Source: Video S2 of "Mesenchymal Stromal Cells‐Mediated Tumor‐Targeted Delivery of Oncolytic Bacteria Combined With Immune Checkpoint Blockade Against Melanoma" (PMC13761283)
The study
The authors load human umbilical cord mesenchymal stromal cells (MSCs) with attenuated Salmonella typhimurium VNP20009 (VNP) and inject them into the tail vein of female C57BL/6J mice carrying subcutaneous B16F10 melanoma. Mice given free bacteria are compared.

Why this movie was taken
It is part of tracing injected cells and bacteria in the living animal with an in vivo cell dynamic imaging system. By the matching figure's colour key, blue is tumour blood vessels, green is MSCs expressing EGFP, and red is VNP expressing DsRed; the blue label is not named. The movie is one colour-merged panel without printed text, clock or scale bar in the two frames seen. The figure covers 18, 24 and 48 h after injection. Frame interval and scale are not given.

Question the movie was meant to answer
Where are the labelled cells and bacteria, if present, relative to the blood vessels in this field, and does their position change during the recording?

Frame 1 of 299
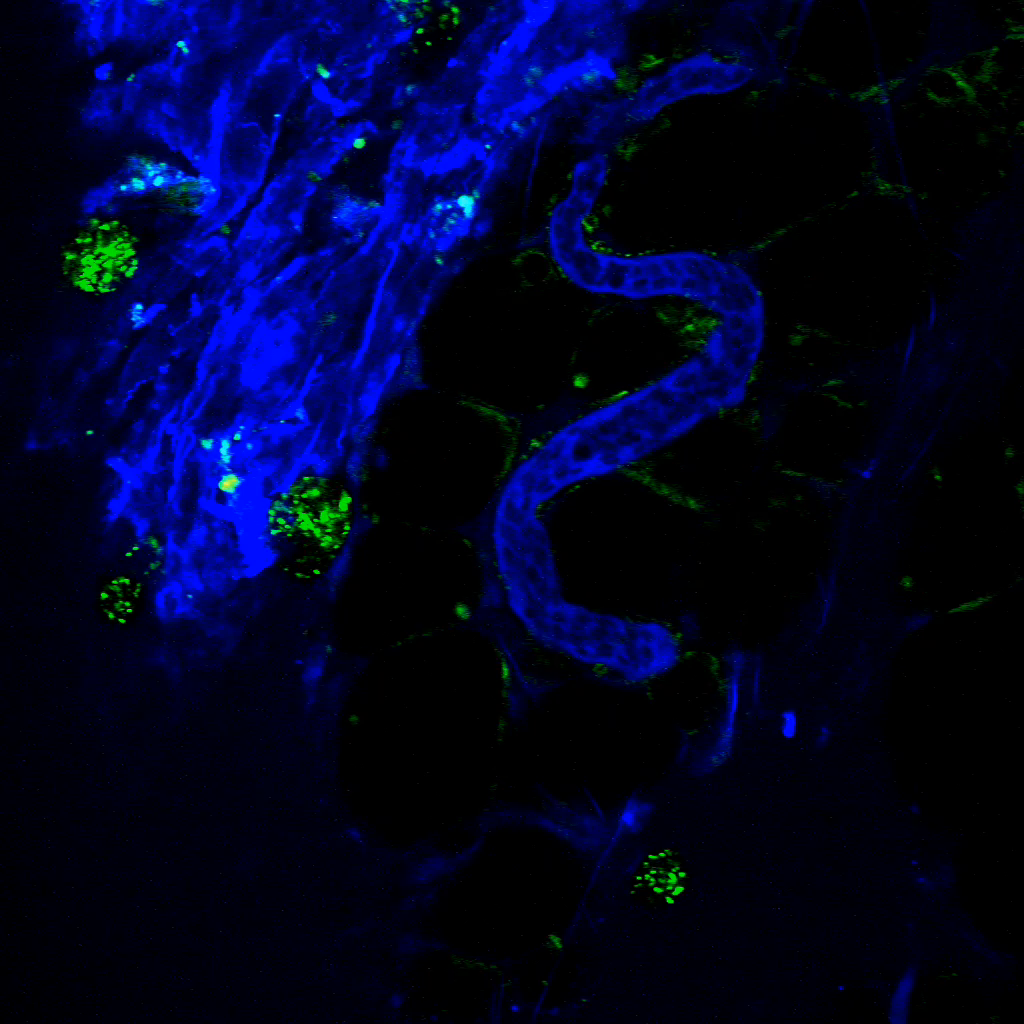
The system is living mouse tissue, presumably in or beside the melanoma, where blood-borne MSCs, meant to carry VNP, must leave the circulation to reach tissue. Tumour vessels are often leaky, and VNP is known to favour hypoxic, poorly perfused tumour regions; the movie asks where carrier cells and bacteria sit and whether they move. No tumour cell is identifiable here, so the place is an inference.

A winding vessel, probably a venule, is filled with the vascular label, and the small dark gaps inside it are probably blood cells excluding a plasma tracer. It threads between large, rounded, unlabelled bodies, most likely adipocytes of the subcutaneous fat. Beside them, the same channel marks a dense fibrous zone, which could be leaked tracer bound to matrix, or collagen signal, rather than open vessels.

Several rounded bodies carrying EGFP-channel signal, the larger ones about as wide as the vessel, lie outside it, at the edges of the fibrous zone and beyond the fat. Their signal is broken into puncta, so they may be MSCs with vesicular or fragmented EGFP, though autofluorescent host cells are possible. Fainter signal along fat-cell borders is probably background. DsRed is scarce: one spot in the fibrous zone shows it, at about half the strength of its EGFP-channel signal. In the paper's two other in vivo movies, the many small bodies that are probably VNP are bright in DsRed with little EGFP signal, and one of those fields also holds an EGFP-dominated mixed spot beside a tracer-laden cell. A broadly autofluorescent or ingested granule is therefore at least as likely here as a carried bacterium. A single frame cannot show flow or migration.

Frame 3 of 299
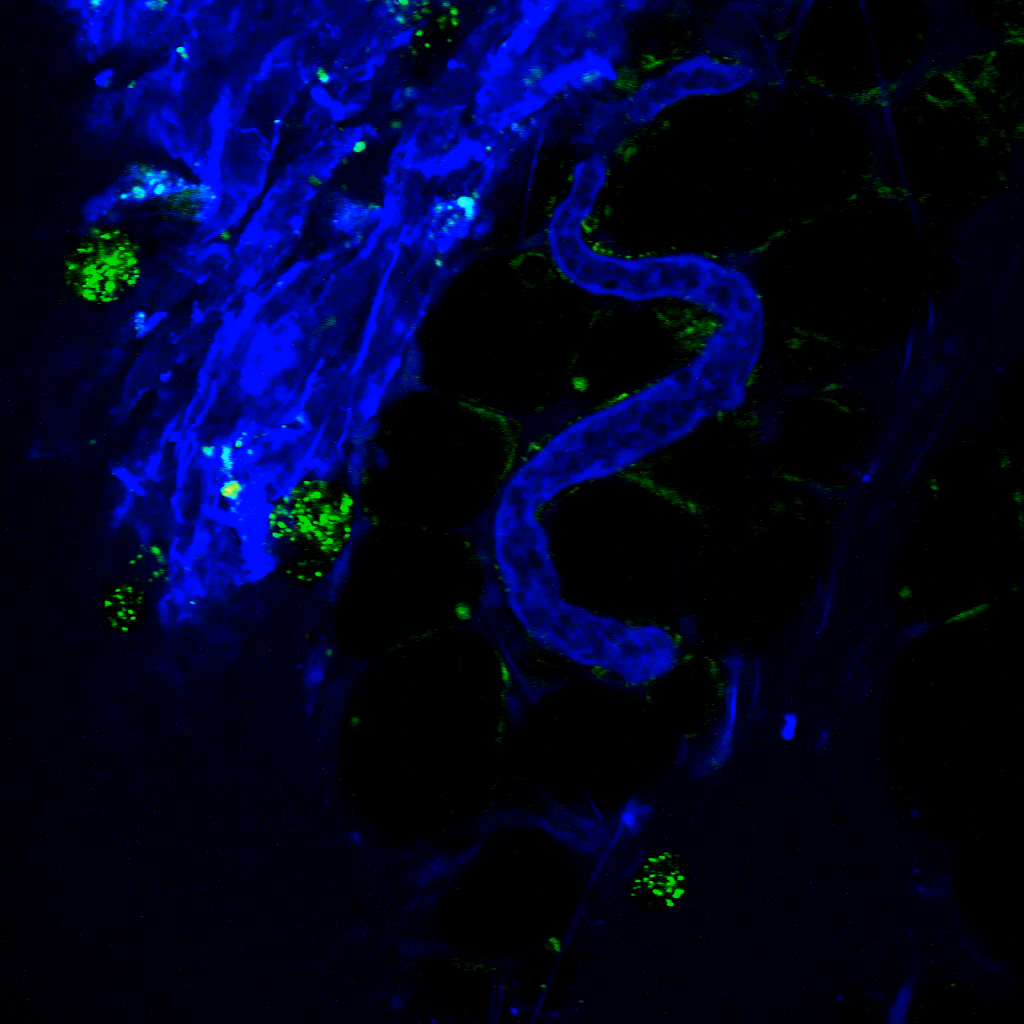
Blood is moving through the winding vessel, so it is an open, perfused channel. The dark gaps in the tracer rearrange from frame to frame while the vessel wall stays put, as expected if they are blood cells being carried through plasma. One larger, rounder gap, possibly a leukocyte, appears about one vessel width further along the lumen in the intervening frame, toward the wider end, and is not recognisable there now. If it is the same cell, flow runs that way, which would fit a collecting venule. The frame interval is unknown, so speed cannot be given.

Outside the vessel, the punctate EGFP-channel bodies keep their shape and shift only slightly, together with the surrounding fibres. That points to tissue movement, probably breathing or relaxation, rather than migration. The spot with mixed DsRed and EGFP-channel signal travels with those fibres too, so it is held in the tissue, which does not settle whether it contains bacteria.

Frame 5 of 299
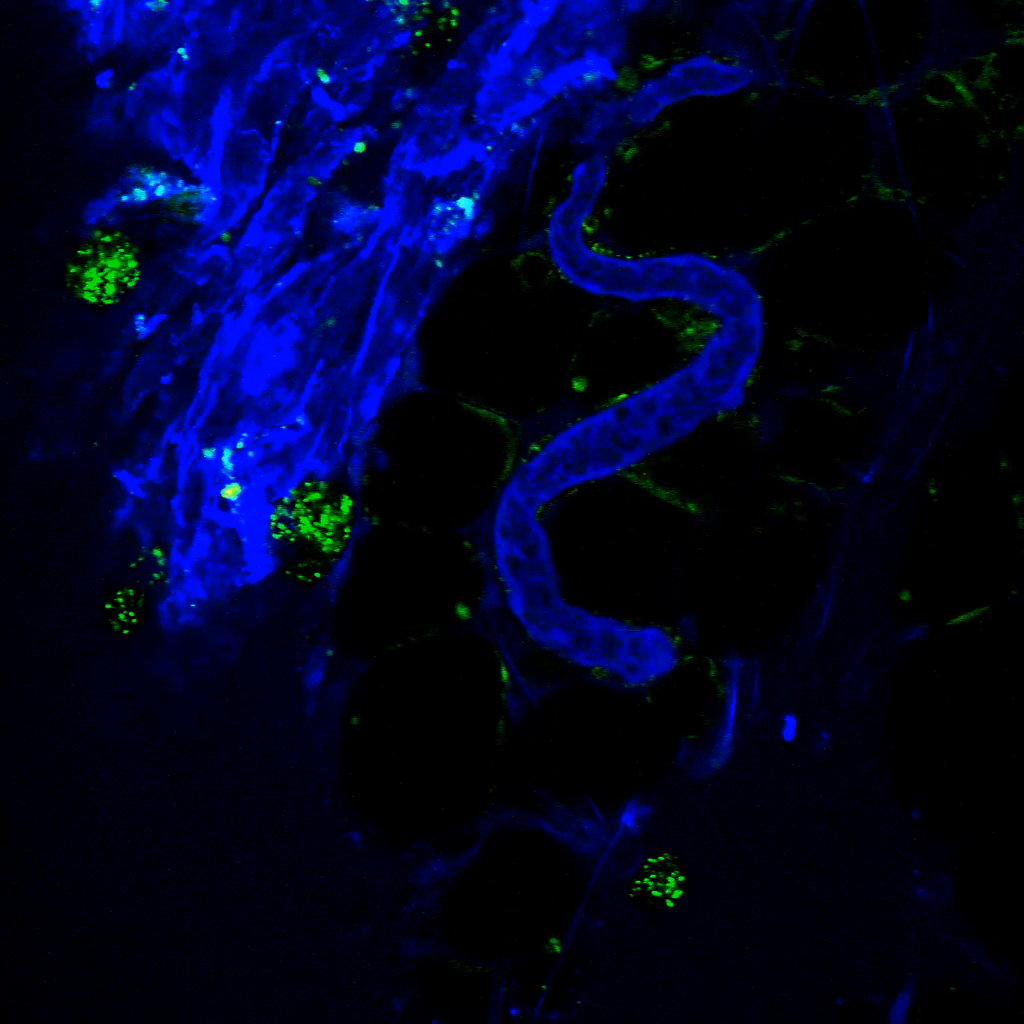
Blood keeps flowing through the venule-like vessel, and its wall holds the tracer in. Most dark gaps are reshuffled in each frame, because mid-stream blood cells probably travel further than their own spacing between frames. One larger gap against the wall can be followed: it advances toward the wider end, by a little under half a lumen width and then by about four fifths of one, keeping its round outline. That supports the flow direction suggested by the earlier round gap, and narrow-to-wide flow fits a vessel collecting blood. A large cell slipping along the wall more slowly than the mid-stream gap seen earlier would fit a marginated leukocyte, although its identity is a guess. A thin, steadily brighter rim lines the lumen, probably cell-free plasma along the wall, although label bound to endothelium would look similar.

The tracer stays sharply confined, with no growing halo among the adipocytes. That argues against rapid leakage here and suggests a fairly intact host vessel, though slow leakage would not show over so few frames.

No EGFP- or DsRed-channel body is recognisable in the bloodstream. The punctate bodies outside keep their places and granule patterns, as does the mixed-signal spot, so neither homing nor exit from the vessel is seen.

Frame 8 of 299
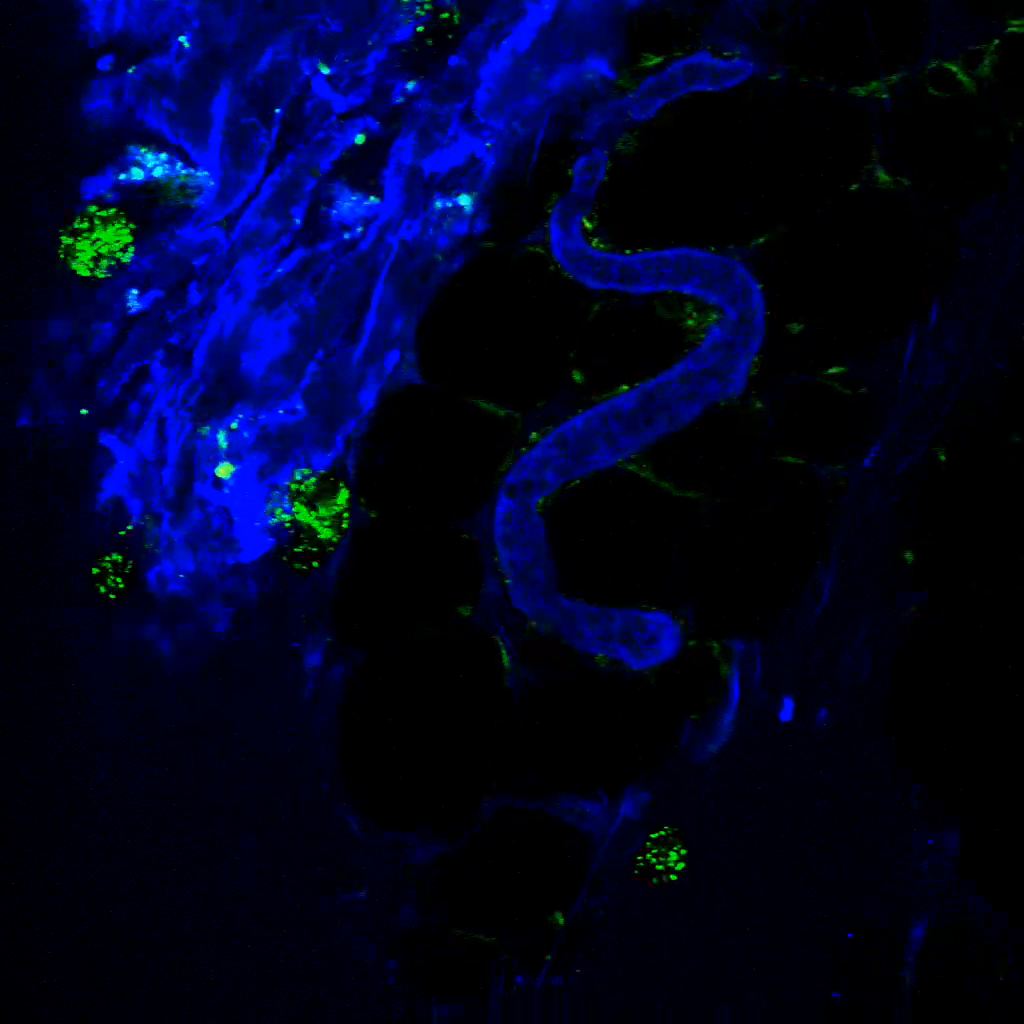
The tissue is shifting and deforming as one sheet, while blood keeps flowing through the venule, where the gaps in the tracer rearrange again. The punctate EGFP-channel bodies, the mixed-signal spot and the fibres all drift the same way, mostly over the last two frames. The vessel's narrow upper end barely moves and its lower loop moves further; the fibrous side moves most, by about a quarter of a large body's width. Such graded displacement fits breathing, muscle tone or settling better than cell migration.

The optical section has probably shifted too: some fibres fade, and a small spot beside the fibrous zone, bright in the first frame and almost gone in the last few, shines again. The body next to the fat now shows a rounder, granule-poor pocket among its puncta, possibly a nucleus in a vesicle-filled cell, either an MSC or a host phagocyte. The changed granule patterns therefore need not mean vesicle traffic.

In the fibrous zone, granules combining vascular-label and EGFP-channel signal persist; these could be macrophages that took up tracer, or broad autofluorescence. No DsRed-only body appears.

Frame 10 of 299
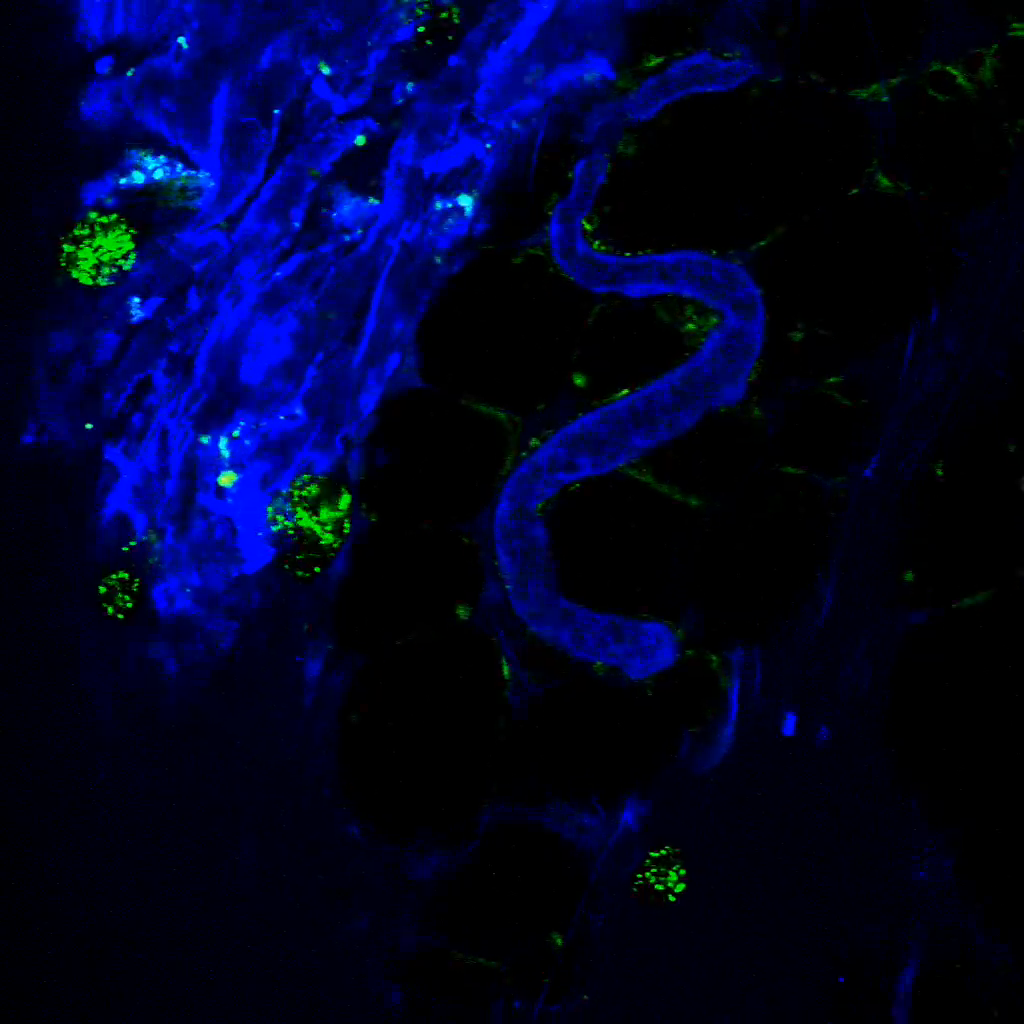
The tissue is being pushed back and forth, and the labelled bodies ride along with it. On the fibrous side, the punctate bodies and fibres first continue a little further in the direction of the push, then reverse and move back past their position at the last note. The body beyond the fat has already reversed and is returning throughout. A reversal fits breathing or another body movement better than the slow settling I also allowed for. If the image is scanned line by line, tissue recorded later in each scan would seem to lead like this, so part of the graded stretch I described need not be real deformation.

The punctate bodies stay extravascular and roughly round, with no protrusion toward the vessel. A faint EGFP-channel strand appears among the distant fat cells, and the granule-poor pocket looks smaller, both probably from a change of focal depth. The mixed-signal spot stays beside the same granules. Blood-cell gaps keep rearranging in the venule, so this movement has not stopped its flow.

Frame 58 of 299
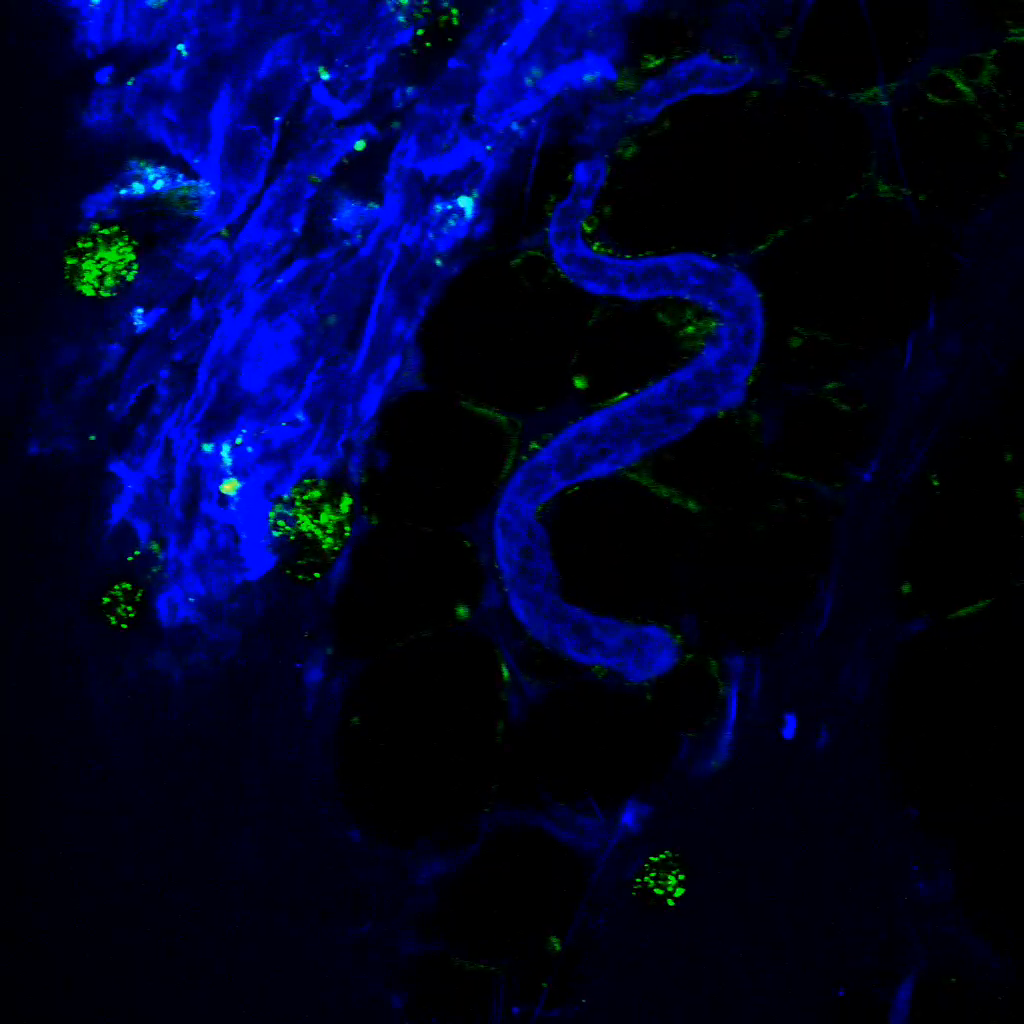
The tissue is being moved by a repeating body rhythm, almost certainly breathing: it rests nearly still, jerks within two or three frames, then eases back over several. In anaesthetised mice, a brief inspiration followed by a longer pause would give this pattern. The movement is also in depth, because the small spot beside the fibrous zone shows during the jerk and return but is nearly lost at rest. Its brightening at the earlier jerk was therefore a change of optical section, not an arrival.

After five such cycles, the tissue state is unchanged. The punctate EGFP-channel bodies keep their places relative to the fibres and fat, stay rounded and send out no protrusions, so no migration is visible over this stretch. The mixed DsRed/EGFP-channel spot stays beside the same granules, with no spread that would suggest bacterial growth or release. The venule still carries rearranging blood-cell gaps and has no new tracer halo, which strengthens the case for an intact, perfused vessel.

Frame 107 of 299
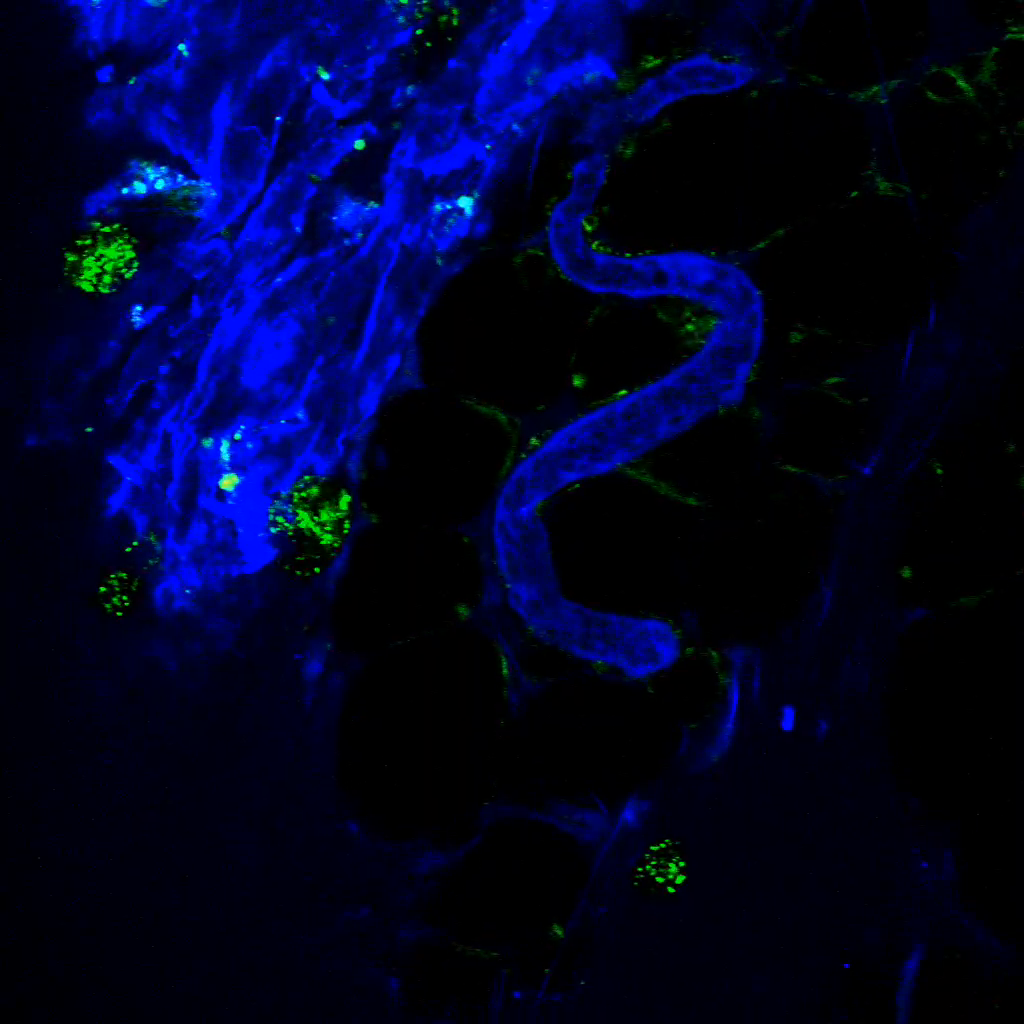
The breathing tissue keeps returning to almost the same state, and the labelled bodies are carried with it; the current frame catches the start of a jerk. When the fibres come back to rest, the larger punctate bodies show nearly the same granule arrangement as at my last note, so neither cell movement nor vesicle reshuffling is visible. The granule-poor pocket opens during each jerk and shrinks on the return, confirming a depth change. The small spot beside the fibrous zone still dims at rest, though a little less than before, and fibres and bodies rest together very slightly further toward the jerk position, so the tissue's resting level may be starting to creep.

One cycle takes about nine frames. Spontaneously breathing mice under different anaesthetics range from about one to four breaths per second [PMC8493718], so this interval of five breaths probably lasts about one to five seconds. MSC crawling and bacterial division take minutes or longer, so the unchanged mixed-signal spot says little about bacterial growth, and still cells could yet be migratory. Blood flow is fast enough to see: the venule's dark gaps keep changing, while its calibre and sharp edge persist.

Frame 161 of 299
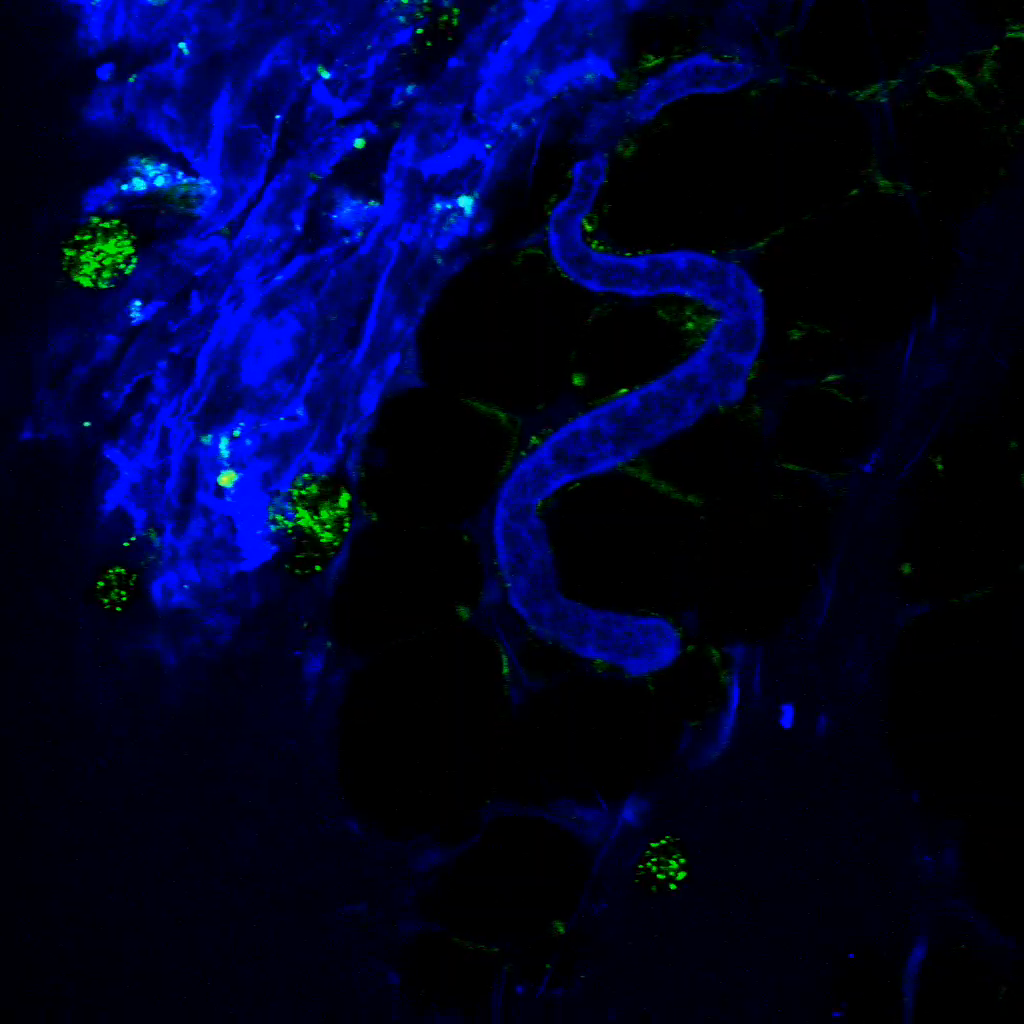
The tissue is still breathing around an unchanged cell arrangement. After roughly six more cycles, the fat and venule return to nearly the same resting places, while the fibrous side rests slightly further toward the jerk position, by about a twentieth of a large body's width. The small spot beside it now stays bright at rest, so the resting depth has shifted a little too. The current frame catches the fibrous side just starting its next jerk; the upper punctate body's shift belongs to that jerk and to the common creep, since its neighbouring fibres move with it, and not to migration. The larger bodies remain round and outside the vessel, and the mixed DsRed/EGFP-channel spot stays beside the same granules. No new DsRed-only body is evident.

The lasting puncta make these bodies' identity worth doubting. Free EGFP normally fills the cytoplasm, and acidic lysosomes dim it, so bright granules without a diffuse background could be EGFP in less acidic compartments, or autofluorescent granules of host cells. This movie cannot separate the two.

The venule keeps its calibre and sharp edge. Its blood-cell pattern advances about one lumen width per frame toward the wider end, so perfusion continues in the direction first seen, without visible leakage.

